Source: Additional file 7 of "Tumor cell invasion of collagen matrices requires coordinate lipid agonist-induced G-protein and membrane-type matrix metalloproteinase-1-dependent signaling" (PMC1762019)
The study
The authors test how two lipid signalling molecules, LPA and S1P, and matrix metalloproteinases (MMPs, enzymes that cut extracellular matrix) affect the movement of human tumour cell lines on flat surfaces and in three-dimensional type I collagen gels.

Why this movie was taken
It is one of a set of side-view time-lapses comparing inhibitors. HT1080 human fibrosarcoma cells were seeded on the surface of a 3.75 mg/ml collagen gel containing 1 µM LPA, in a small square glass casing laid on its side, so that the gel surface and the depth of the gel are seen in profile. The medium contained 5 µg/ml TIMP-1, a protein inhibitor described as acting on soluble but not membrane-type MMPs. Single panel, greyscale; no fluorescent marker is described. One frame about every 10 min, covering 24 h. The related figures used 10× magnification; there is no printed clock or scale bar. The frames do not label which side is the cell layer.

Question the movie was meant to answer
With TIMP-1 present, do the cells enter the LPA-containing gel, and if so how far and how fast?

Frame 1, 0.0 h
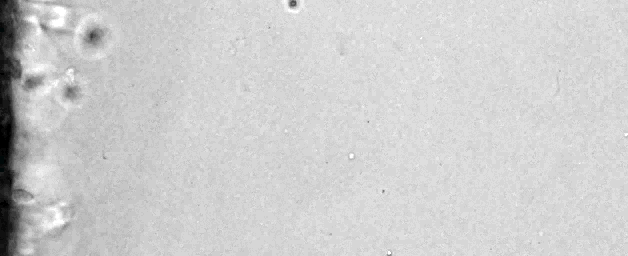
HT1080 fibrosarcoma cells sit on a type I collagen gel seen in profile, and the question is whether they can leave that surface and invade. LPA acts through G-protein-coupled receptors that, in other work, drive Rho- and Rac-dependent contraction and protrusion. Because it was loaded into the gel, it may both stimulate movement and draw cells inward. At 3.75 mg/ml the fibril mesh is probably tight enough that a cell body must squeeze through, pull fibrils apart or cut them. HT1080 cells are known to make soluble MMPs and the membrane-anchored MT1-MMP, a collagenase that TIMP-1 inhibits poorly. TIMP-1 therefore asks whether invasion needs the soluble enzymes; continued entry would fit membrane-type cutting or protease-independent movement, without separating the two.

Invasion has barely begun, if at all. The cells crowd along the dark edge, which I take to be the gel surface, and the collagen beyond holds only small specks, with no elongated cells or tracks. A few blurred, rounded cells lie just ahead of the edge, roughly one to three cell widths in. They may be early entrants, or cells on a tilted or curved surface outside the focal plane, so this position is the baseline for judging later advance.

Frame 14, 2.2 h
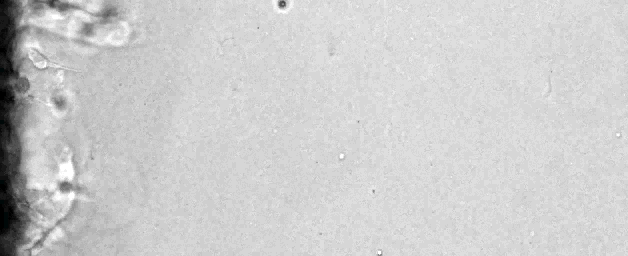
The cells are switching from sitting at the surface to polarised, protrusive movement into the collagen, so TIMP-1 has not blocked this first step. One cell near the edge shows a thin process from about 0.5 h, which lengthens by 1.5 h, and by 2.2 h its compact body follows behind a long, fine extension pointing into the gel. Such a process can slip between fibrils that a cell body cannot, so it probably needs adhesion and actin assembly more than cutting.

The cluster beside it has stretched into strands running inward, and its front is about one cell width further in. The lower cluster lengthens less, while a rounded, defocused cell between them makes no clear advance, so entry is patchy.

Specks throughout the gel also shift toward the cells, by about a third more near them than far away. This graded stretch could be contractile pulling, which LPA promotes in other work, but most of the shift is shared by the whole gel, which fits gel sliding or stage drift as well. Cell depth is therefore best judged against the specks.

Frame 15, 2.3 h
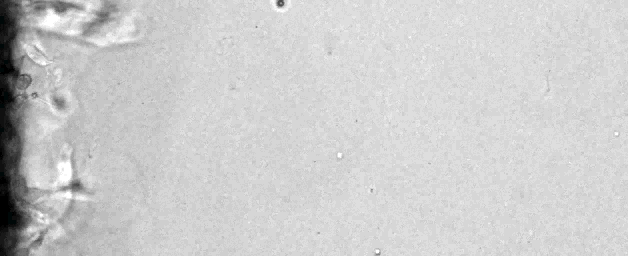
Invasion now runs as a stop-and-go cycle of extending, testing and following, with cells out of step. In the lower cluster, a dark, blurred cell body shifts inward by about one cell-body width, into the process it already had ahead of it, while the process tip gains much less. That fits contraction pulling the body along an anchored protrusion, probably by actomyosin. The specks drift slightly the other way and the neighbouring rounded cell holds its place, so drift does not explain the step, although tilting of this defocused cell could contribute.

The cell near the edge does the opposite: its long, fine extension is no longer visible and its body is now a short spindle, no deeper than before. The process probably retracted or left focus, so a protrusion does not guarantee entry. The upper strands advance only slightly. One step cannot show which protease, if any, was needed.

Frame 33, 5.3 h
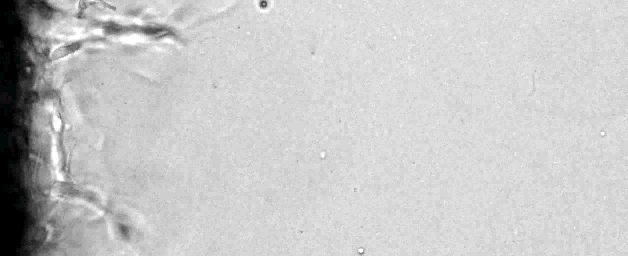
Invasion is becoming collective in pattern: leaders penetrate the gel and other cells follow, still with TIMP-1 present. The lower blurred leader stretches inward, then its body leaves the cluster, moving roughly three cell widths deeper. Most of that gain comes by about 4.3 h; afterward it turns more sideways than inward. Near the end, a second elongated cell occupies the path behind it. The leader has probably opened a channel that lowers resistance for followers, by membrane-type cutting or by displacing fibrils. In the upper group, a fine process probes well beyond the bodies, and a spindle-shaped cell lines up behind the strand.

Entry remains selective, since several bright cells stretch end to end parallel to the surface instead of turning inward.

The dark edge also begins to move inward by nearly a cell width, while the specks keep moving the other way, toward the cells. Their shift is only slightly larger near the cells than far away, so most of it belongs to the gel as a whole. Cellular traction may add to it, but the shared part is just as well explained by the gel sliding or by drift.

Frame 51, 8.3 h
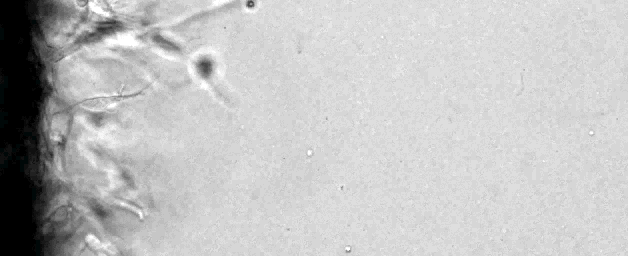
Invasion is broadening at the front and individualising at its tip, with TIMP-1 still present. The upper strand's leader forks, pulls away from its followers by 7.8 h and gains roughly three cell widths relative to the specks. It then rounds up and pauses, and by 8.3 h sends a new process deeper. A follower spindle stays behind, so leader-follower contact is temporary.

A cell at the end of the surface-parallel row turns inward. It puts out a branched process, its body follows, and most side branches are lost as one long process dominates. It was probably sampling fibrils and keeping the best-anchored branch. Parallel alignment was therefore not a refusal to invade. Other cells below also point inward, whereas the lower leader travels sideways, gaining little depth, and leaves view.

Specks now shift almost equally at all depths, weakening my traction gradient; drift or whole-gel movement explains it as well. Soluble MMPs seem dispensable here, assuming TIMP-1 is active, but the alternative route remains unidentified.

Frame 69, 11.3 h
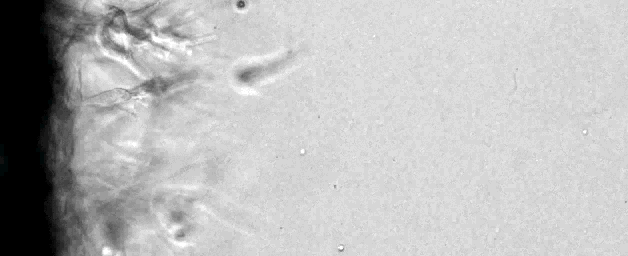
The invading front is deepening and filling in, while its leader slips back into testing the matrix. A follower leaves the strand behind, reaches the paused leader by 8.5 h and stays pressed against it until about 9.3 h. The leader then restarts, gains roughly two cell widths by 9.7 h, and leaves the follower behind a gap. Two cells can therefore meet and part within about an hour; contact came before the restart, but the timing alone cannot show that it caused it. After that the leader's body nearly stalls while a long process grows deeper, so protrusion and body transport are again uncoupled.

The branched cell near the surface pauses too. A round body appears beside it at 9.8 h, and by 10.3–11.3 h two cells lie in line, the front one extending deeper. This could be division or a neighbour using the same path. Behind the lower front, more cells send in fine processes.

The dark edge keeps shifting inward while the specks move the opposite way, which simple drift cannot explain. The cell-filled zone probably grows denser or thicker and blocks more light, although collagen compaction or local matrix loss could also move the edge. The specks' motion need not have the same cause: in the paper's untreated companion culture the edge also advances, yet specks in the gel ahead stay almost still.

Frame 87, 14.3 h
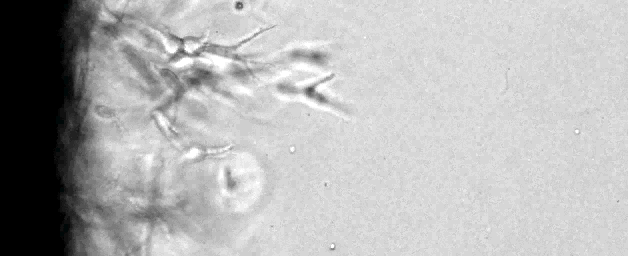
Cells behind the leader are now renewing the invading front, still with TIMP-1 present. The leader pulls its body in by 12.3 h, pauses, then gains ground until 13.8 h, forks, and stalls. A follower emerges beside it at 12.8 h, moves in quickly and by 14.3 h has pushed its own forked tip deeper. Leadership is therefore interchangeable; an opened path may help, although the follower takes a neighbouring track. Between them the front gains about one and a half cell lengths in 3 h, faster than before.

Proliferation adds cells within the gel. Behind the front, a branched cell rounds up by 13.5 h, shows a central bar like a metaphase plate at 13.7 h, and is two rounded bodies by 13.8 h. It keeps its long forward process throughout, and by 14.3 h the daughters' processes point both deeper and back toward the surface. This is mitosis with an anchored process retained. A lower cell also rounds up partly, but defocus leaves its state uncertain.

Nearer the surface, a thin trailing process fades from view, consistent with rear release. Most specks move toward the advancing edge, about equally at all depths, while one beside the upper invaders barely moves. The collagen there may be held or pushed locally by the invaders, on top of a shift shared by the rest of the gel.

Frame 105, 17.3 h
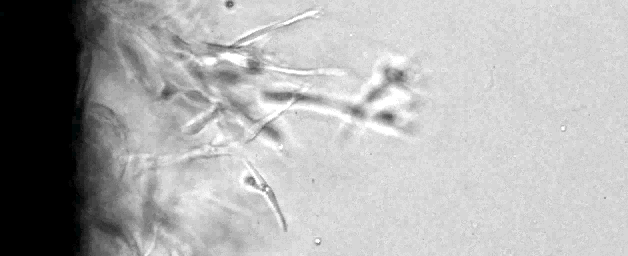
Invasion continues by relay and by division inside the gel, still with TIMP-1 present. The lower leader drops its fork, compacts, then carries its body inward fastest between 14.8 and 15.8 h, and stalls after about 16.3 h. Followers come up behind it, and by 17.3 h one body lies almost against it. The upper leader has a second body behind it at 15.8 h, probably a follower, then turns sideways, so local guidance varies even at the tip.

Farther back, a cell rounds up by 15.8 h, becomes two adjoining round bodies by 16.3 h, and these elongate apart by 17.3 h. This is a second mitosis within the collagen, and its daughters regain an elongated, migratory shape within about an hour.

A Y-shaped cell lengthens two competing arms until 16.8 h; by 17.3 h they look disconnected, through junction retraction, separation of touching cells or loss of focus.

The specks' shift toward the cells is no greater near them, which again fits movement of the whole gel better than local traction; the edge still moves inward.

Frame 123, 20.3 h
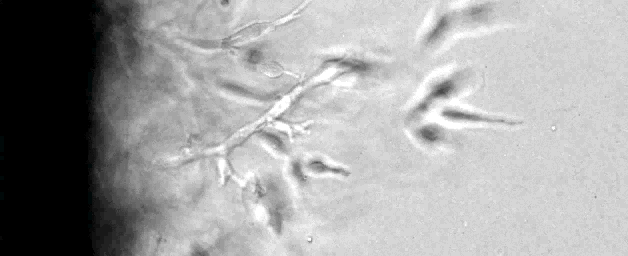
The leading cells have broken away into the collagen as a detached group, while a chain of followers builds behind them. The lead strand pulls its rear in between 17.8 and 18.8 h, and its upper arm separates as its own elongated cell by 19.3 h. The lower leader then drives a long process deeper until 19.8 h and stalls, leaving cell-free collagen behind it. Three dark bodies lie there by 20.3 h, either clustered cells, branches or daughters; I see no clear mitosis.

The Y-shaped cell's arms look joined again at 17.8 h, so the earlier gap was probably loss of focus. Bodies thicken its upper arm into a long, continuous chain, probably several cells sharing one track. Upper neighbours instead retract their processes.

The edge moves inward while specks ahead move back almost equally, and one beside the cells moves less. Compaction of the invaded zone could draw the untouched gel along as a block, but the whole gel sliding, with the edge advancing for a separate reason, fits as well. The untreated companion culture favours the second reading, because cells invade there without drawing in the gel ahead.

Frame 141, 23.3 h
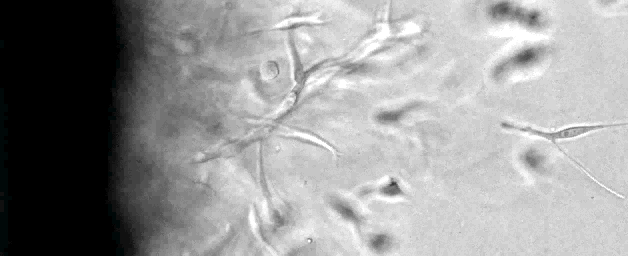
The invasion becomes more dispersed at its front while the chain behind it keeps remodelling, still with TIMP-1 present. The leader now travels almost steadily until 22.8 h, repeatedly forking at the tip and drawing up its rear by 22.3 h, then stalls with long, divergent processes. By 23.3 h one also points back toward the surface, so its polarity has loosened, probably as opposing anchors compete. The dark bodies beside it separate into elongated cells by 21.3 h and move deeper, so the earlier cluster was several cells rather than branches of one.

Within the chain, a cell swells and rounds by 21.0 h, becomes two adjoining bodies by 21.2 h and re-elongates by 21.8 h, probably a division. The chain's upper end detaches at the same time. Its links are therefore probably temporary contacts along a shared track, which rounding may loosen. A second bright body leaves the chain at 22.0 h and closes up on the detached one by 22.3 h, so a follower, not a division, bridges the gap before it partly reopens. A new side arm reaches a neighbouring spindle by 22.8 h.

One cell retracts its process and stays round from 21.3 h, perhaps too long for mitosis; arrest or death is possible. Sustained entry supports a route insensitive to TIMP-1, without identifying MT1-MMP.

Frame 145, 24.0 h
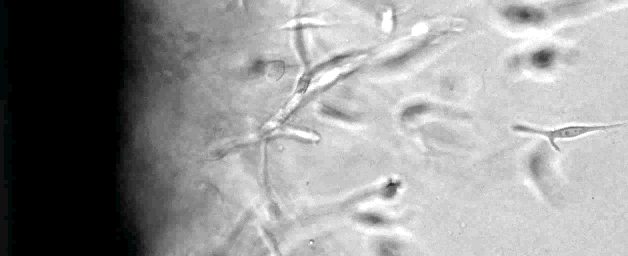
At 24 h invasion is still active, but the visible leader is reorganising its anchors rather than travelling. Its side process shrinks to a stub from 23.7 h and its rear process also withdraws. The rear then regrows toward the surface within about 10 min, while the body barely moves. Losing one competing anchor was therefore not enough to restart the body, probably because traction is still divided front to back.

Others keep advancing. A deep upper cell sends a long process inward, and the chain's upper arm extends deeper as its short side arm pulls back. A defocused cell crosses from the chain's surface side to its deep side, probably in another plane, so sharing that track is optional. The round cell remains round, making arrest or death likelier than mitosis.

Cells thus entered and spread many cell lengths within 24 h despite TIMP-1, in stop-and-go bursts. That argues against dependence on TIMP-1-sensitive MMPs, though without an untreated comparison here, partial slowing cannot be excluded.

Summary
HT1080 cells moved from the gel surface deep into LPA-containing collagen despite TIMP-1. Entry had barely begun at 0 h. By 2.2 h cells sent fine processes inward, and by 5.3 h leaders were in the gel with followers behind. Movement was stop-and-go: a process extended, sometimes forked, the body followed, and the rear retracted. This fits adhesion, actin protrusion and actomyosin contraction, which LPA promotes in other work, though none was labelled. By 7.8 h a leader had separated, and a follower met it briefly from 8.5 h; from 12.8 h another follower overtook the stalled front, so leadership was exchangeable. Cells divided within the gel at about 13.8 and 16.3 h, and probably again at 21.2 h. By 20.3 h a detached lead group had collagen behind it, while a multicellular chain formed nearer the surface. Through 24 h cells dispersed and remodelled their processes. The dark edge moved inward from about 2.5 h, and the specks moved toward the cells until about 20 h. The speck shift was clearly graded only in the first hours, so most of it looks like movement of the whole gel, with a small local pull possible.

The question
Yes, cells enter with TIMP-1 present. By 24.0 h the deepest clearly visible body lies roughly nine or ten cell-body lengths from the dark edge, with a process reaching further. Measured against the specks, the front gains about 0.4 body length per hour up to 11.3 h and about 0.6 afterward, in bursts and with changing leaders; I cannot give micrometres without a scale bar. The 0.0, 5.3, 11.3, 20.3 and 24.0 h frames show this. The movie answers entry clearly, but depth and speed only partly, because edge and gel move and cells leave view. In the paper's companion movies, untreated cells reach a similar depth, no greater than here, whereas cells given GM6001, a broad MMP inhibitor, or TIMP-3 stay mostly near the surface. With one movie each, TIMP-1 shows no sign of slowing entry, and a protease it spares is probably needed. MT1-MMP is a good candidate, because wild-type TIMP-1 inhibits it poorly [PMC6359047], but this movie does not identify it or show that the added TIMP-1 was active.

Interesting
First, cells form a long, branched chain (20.3–24.0 h), yet its gaps open and some cells bypass it. It may be a shared track with temporary contacts. I am fairly confident of the chain, not of a track. Reflection imaging and cleaved-collagen staining, with and without MT1-MMP knockdown, would show whether leaders cut or displace fibrils.

Second, the edge advances inward while specks move the opposite way, but the two may be separate. In the untreated companion the edge also advances while the gel ahead stays still; with GM6001 neither moves much; with TIMP-3 the gel shifts although few cells enter. The advancing edge therefore goes with invasion, probably as the cell-filled zone densifies, while the speck shift is probably gel sliding. Confidence is moderate, since surface cells could still pull on a loosely held gel. Embedded beads, cell-free gels and Rho-kinase or myosin inhibition would test this.

Third, cells round up, split and spread again inside the collagen (13.3–14.3 h and 15.8–17.3 h), one of them keeping its forward process. Dense collagen therefore permits mitosis, and division may replenish the front. Confidence is good for those two events, moderate for the one in the chain at 21.2 h, and low for their contribution. Histone-labelled nuclei, lineage tracking and blocked proliferation would measure it.

